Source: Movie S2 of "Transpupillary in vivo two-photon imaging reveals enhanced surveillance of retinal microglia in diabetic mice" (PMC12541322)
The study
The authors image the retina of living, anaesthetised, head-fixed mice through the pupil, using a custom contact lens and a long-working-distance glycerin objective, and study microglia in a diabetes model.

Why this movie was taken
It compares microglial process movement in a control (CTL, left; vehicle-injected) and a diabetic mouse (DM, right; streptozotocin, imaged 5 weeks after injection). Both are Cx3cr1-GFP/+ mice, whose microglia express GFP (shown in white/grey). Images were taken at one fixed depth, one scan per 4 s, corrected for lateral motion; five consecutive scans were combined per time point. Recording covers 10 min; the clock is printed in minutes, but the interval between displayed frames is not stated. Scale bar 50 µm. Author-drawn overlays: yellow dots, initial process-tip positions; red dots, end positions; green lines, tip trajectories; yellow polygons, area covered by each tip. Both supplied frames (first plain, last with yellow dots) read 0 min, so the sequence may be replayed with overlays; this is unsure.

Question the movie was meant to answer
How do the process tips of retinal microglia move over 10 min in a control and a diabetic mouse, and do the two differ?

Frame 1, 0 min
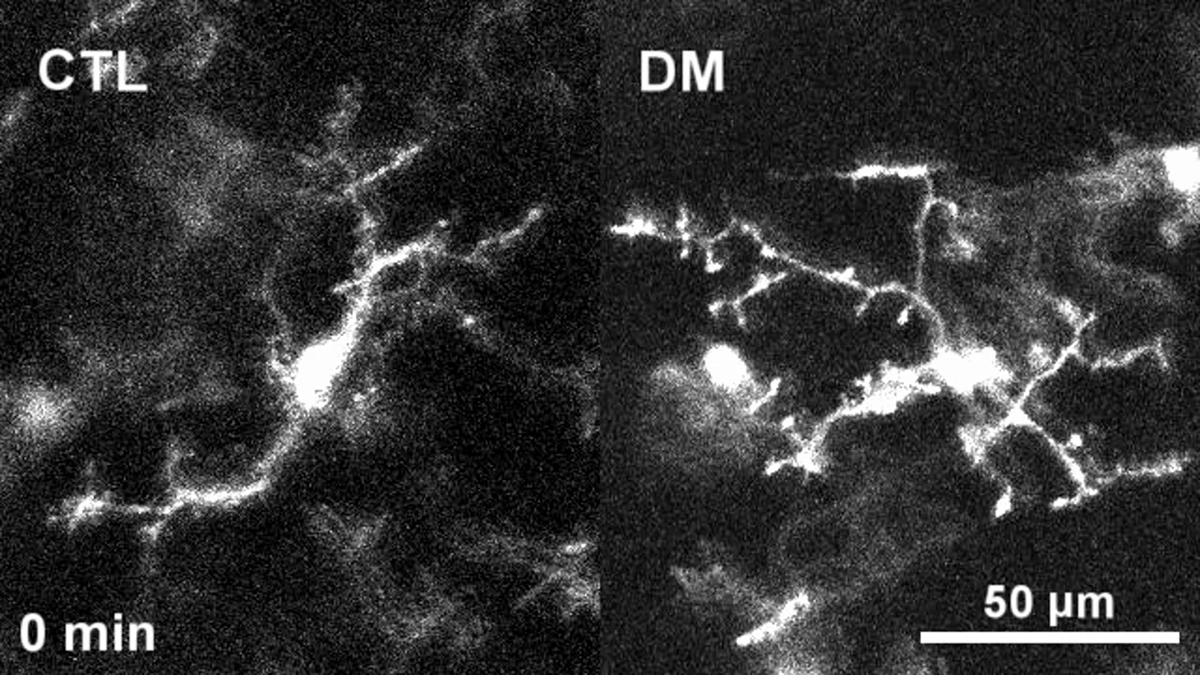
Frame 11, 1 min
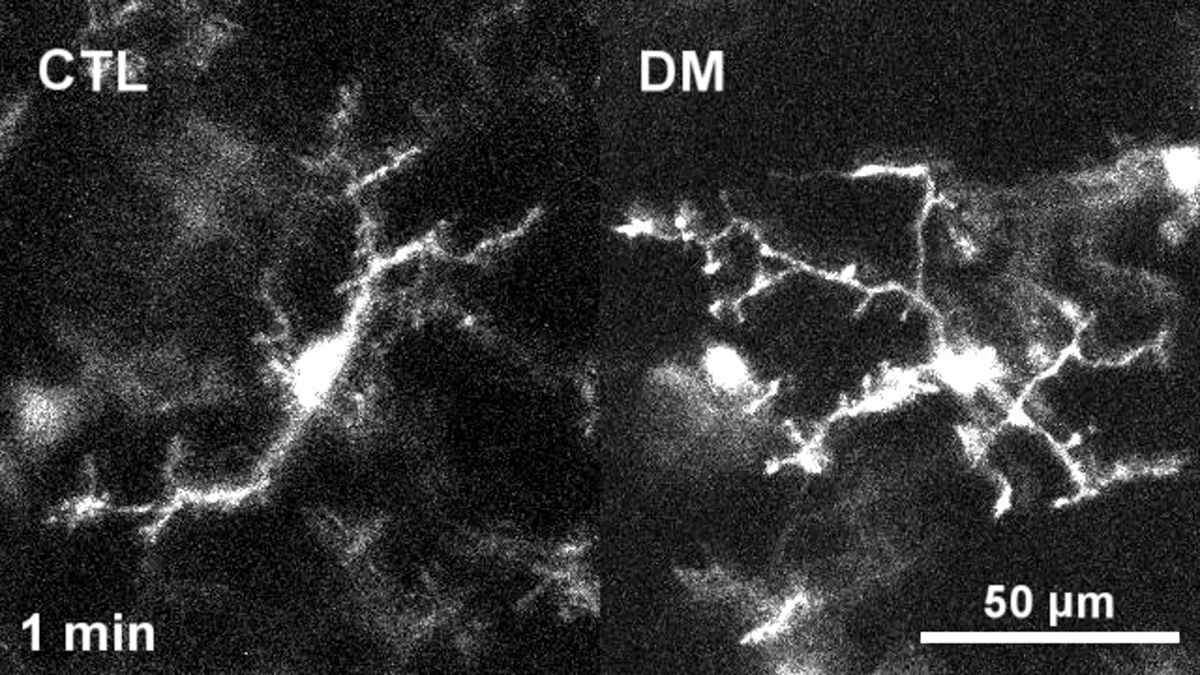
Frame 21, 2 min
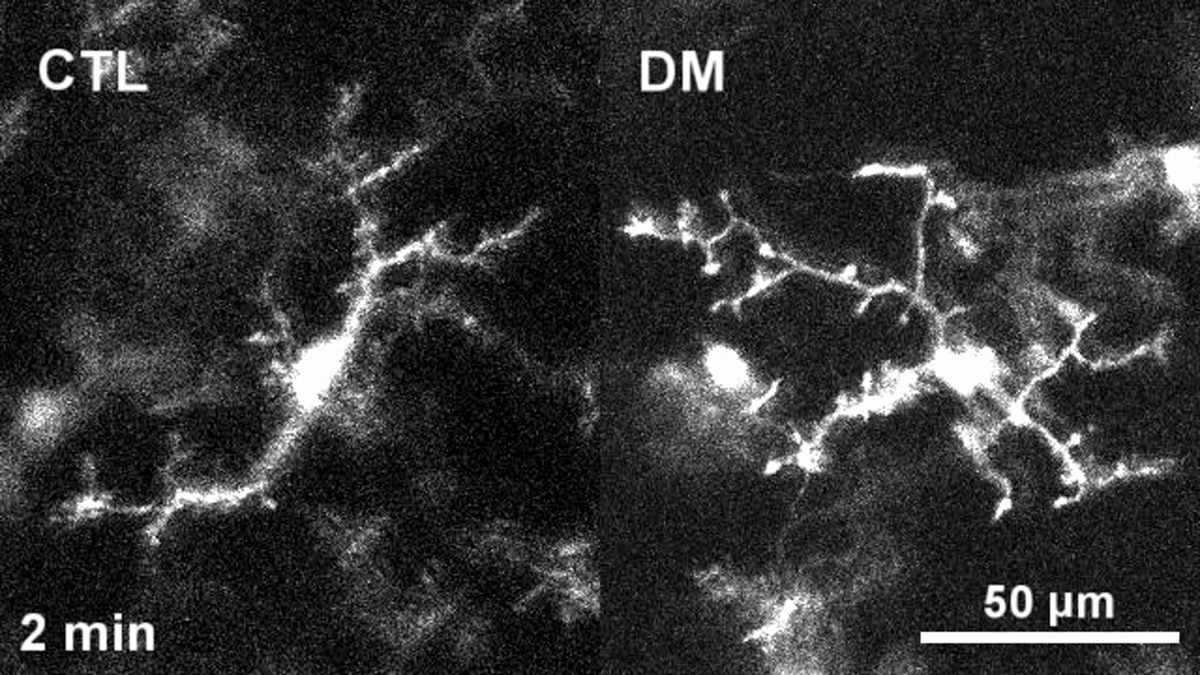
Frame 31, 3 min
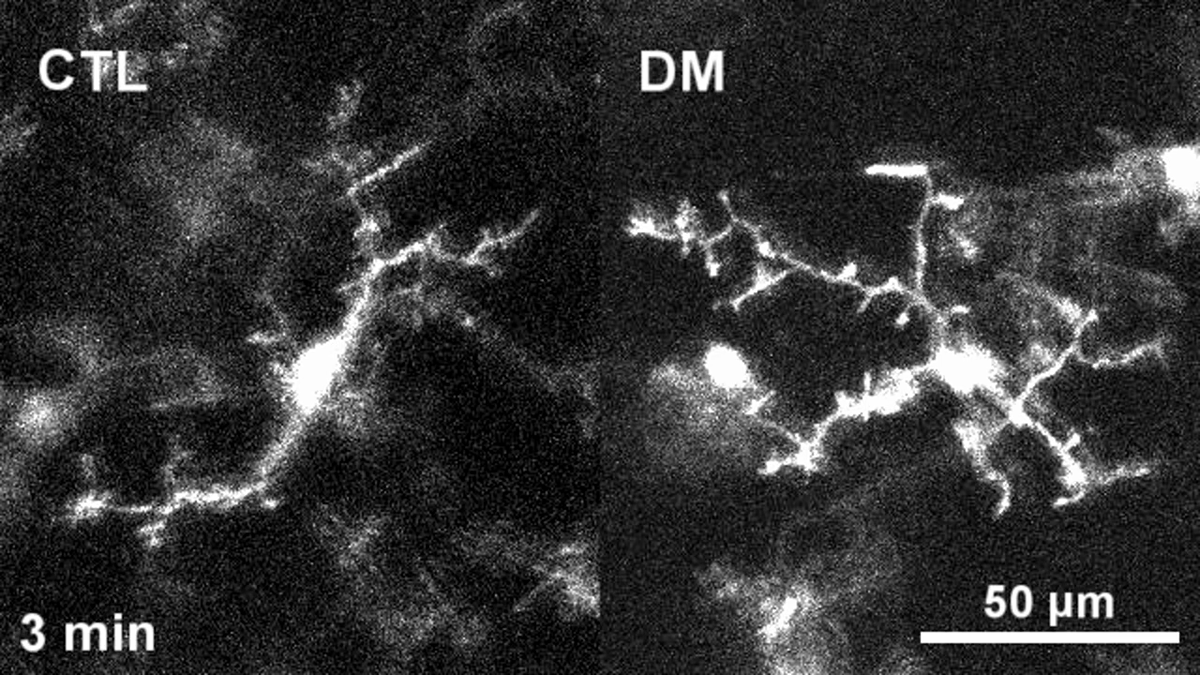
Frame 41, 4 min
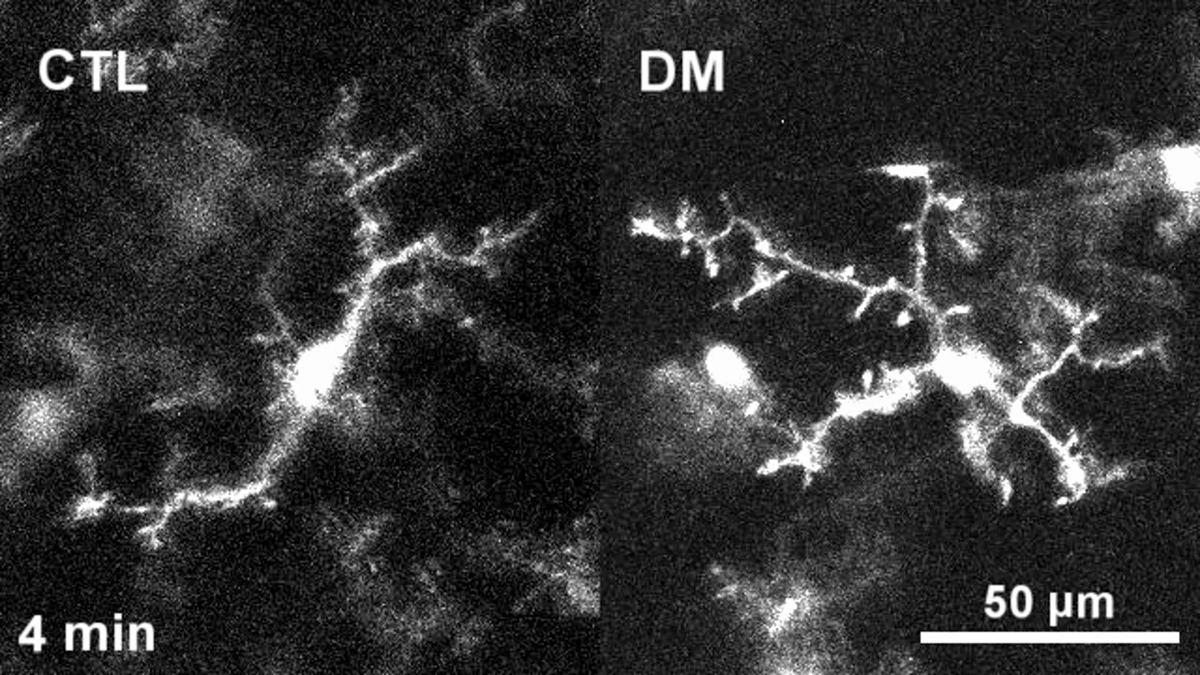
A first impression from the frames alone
Ascending process empties its arm while the shaft behind it thickens and sprouts. Seen: as the arm shortens by about 12-14 µm, the vertical shaft, thin and dim at 0 min, becomes thicker and brighter and grows two side twigs where it was nearly bare. A bright swelling in mid-shaft at 3-4 min comes before the bud clearly visible there by 5 min. Inference: cytoplasm and membrane from the withdrawing arm may be pushed back and reused nearby, so that retraction feeds local sprouting. Mid-shaft swelling before budding fits flow of material better than sprouting that is independent of the arm, but causality is unproven.

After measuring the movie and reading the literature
Retracting microglial arm beside a sprouting shaft
In one retinal microglial cell of a diabetic mouse, a branch tip pulled back about 13 µm while the stem behind it brightened and grew two side buds, but the mid-stem gained most of its brightness before most of the arm had gone, so the movie does not show that the arm fed the buds.

The decisive test, following labelled material from the arm, cannot be run on this movie, and one result goes against my reading: in 6 of 6 retractions I measured (5 in the diabetic cell, 1 in the control cell), signal rose just behind the withdrawing tip. The choice below therefore stays narrow.

Seen, in one branch of one diabetic cell: a bright terminal arm withdraws about 13 µm over ten images. Meanwhile the mid-shaft behind it doubles in GFP signal, and two left buds appear at about 4 and 5 min. Registration holds to about 0.1 µm and background is flat; seven of seven stretches outside the shaft end at 0.68-1.35 of their start. Early thickening is not resolved, since width is near the optical limit. The right-hand twig was there at the start. The observation is confirmed with these corrections.

The proposed cause, that the arm's contents fed the shaft and buds, is not supported in this branch. By 3 min the mid and lower shaft had made 69% and 83% of their gain, while the arm had shown 19% of its loss. Because the arm is saturated, I repeated this with area: 60-81% of gain against 13-27% of loss, at four of four thresholds. The shaft segment between arm and swelling did not brighten at 2-5 min, and the kymograph has two separate gain zones with no travelling packet. Minute-by-minute correlations are weak and depend on segmentation (-0.71; -0.50, P=0.17).

Coupling is not disproved. End totals are similar, and two of the other pairings correlate (r=0.75 and 0.67), though not after allowing for seven tests. But the boxes also catch the retreating stub, and gain often exceeds loss, which simple transfer cannot do. Ordinary collapse of a tip into its base would look alike. A depth change could supply part of the brightening, given one fixed plane and about 20 µm axial resolution. In control Movie S1, 2 of 3 hand-picked events look similar, so the pairing need not be special to diabetes; the automated test there was inconclusive.

The source paper uses this arm as its retraction example (Fig. 3D); the upper-shaft thickening and a bud are visible but undiscussed. Figs 2, 4 and S6 give population measures. Nearest in print is PMC13296839, which pairs extension with retraction in stimulated slices and proposes membrane redistribution. What is left is a timing description of one branch. Its cause, including independence from the arm, is untested.

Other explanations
A. Arm material feeds the mid-shaft and buds: about 25%. For: 6 of 6 retractions paired with proximal gain, similar totals, lower-right process r=0.75, permutation P=0.024; CTL up-right r=0.67, P=0.047 (seven pairings tested, neither survives correction). Against: order in time and the dim gap. In several pairs gain exceeds loss early (far-left 72 vs 51 at 3 min; CTL 66 vs 21), which is not simple transfer, and boxes behind a tip also catch the retreating stub. Diffuse exchange of free GFP without a visible packet is not excluded. Collapse of the arm into the corner and upper shaft at 6-9 min is likely but is ordinary retraction.
B. Change of depth or tilt: about 20%. For: one fixed depth and about 20 µm axial resolution; it could explain early shaft doubling and totals that are not conserved. Against: background stable and the doubling confined to this shaft; new buds are lateral shapes.
C. Drift, bleaching, display scaling, repeated frames: under 5%.
D. An outside cue recruiting material from the soma: untested, no cue visible; overlaps with the best explanation.

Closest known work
Nearest: PMC13296839 (opened, keyword passages). Brain-slice microglia extend proximal processes toward ATP or Aβ while retracting distal ones, and fast redistribution of plasma membrane is proposed. Same: paired retraction and growth, and the reuse idea. Differs: stimulated slices, whole-cell scale, no flow measured. Left as new: only a minute-by-minute description of one branch in a living diabetic retina where mid-shaft gain precedes most arm loss.
PMC3240471 (opened): neurite branch growth often accompanied by retraction of neighbours; tubulin model. Neurons, not microglia.
PMC3026789 (opened by keyword): retinal explant microglial motility; no relevant passage found.
PMC5783715 (abstract only): constant extension and retraction of microglial processes.
PMC12541322 (source, opened): shows this retraction.

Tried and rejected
Drift, repeated frames, bleaching, global brightening: rejected as full explanations.
Mass balance at thresholds 0-90: order unchanged, but the arm+shaft+twig sum rises by 80-101 at 3 min and 114-155 at 9 min, so conservation is not shown (saturation, depth, and rising right-hand haze, 41 to 60).
Automated loss-triggered test: near losses S1 foreground gains 4.81 versus 2.75 at random sites, S2 DM 5.96 versus 2.71, S2 CTL 3.57 versus 3.23. These lean toward pairing, but cutting out the changed blob biases the test and the reverse (gain-blob) test deviates comparably, so no direction can be read.
Hand-box test: 6 of 6 retractions paired with proximal gain; correlations for the arm itself r=0.33 (corner/upper shaft, P=0.38) and -0.50 (mid/low, P=0.17); lower right 0.75 (P=0.024), far-left 0.36, left-lower 0.57, mid-left 0.26, CTL 0.67 (P=0.047). It includes stubs moving into the proximal box.
My earlier r=-0.71 depends on how the shaft is segmented; I no longer lean on it.

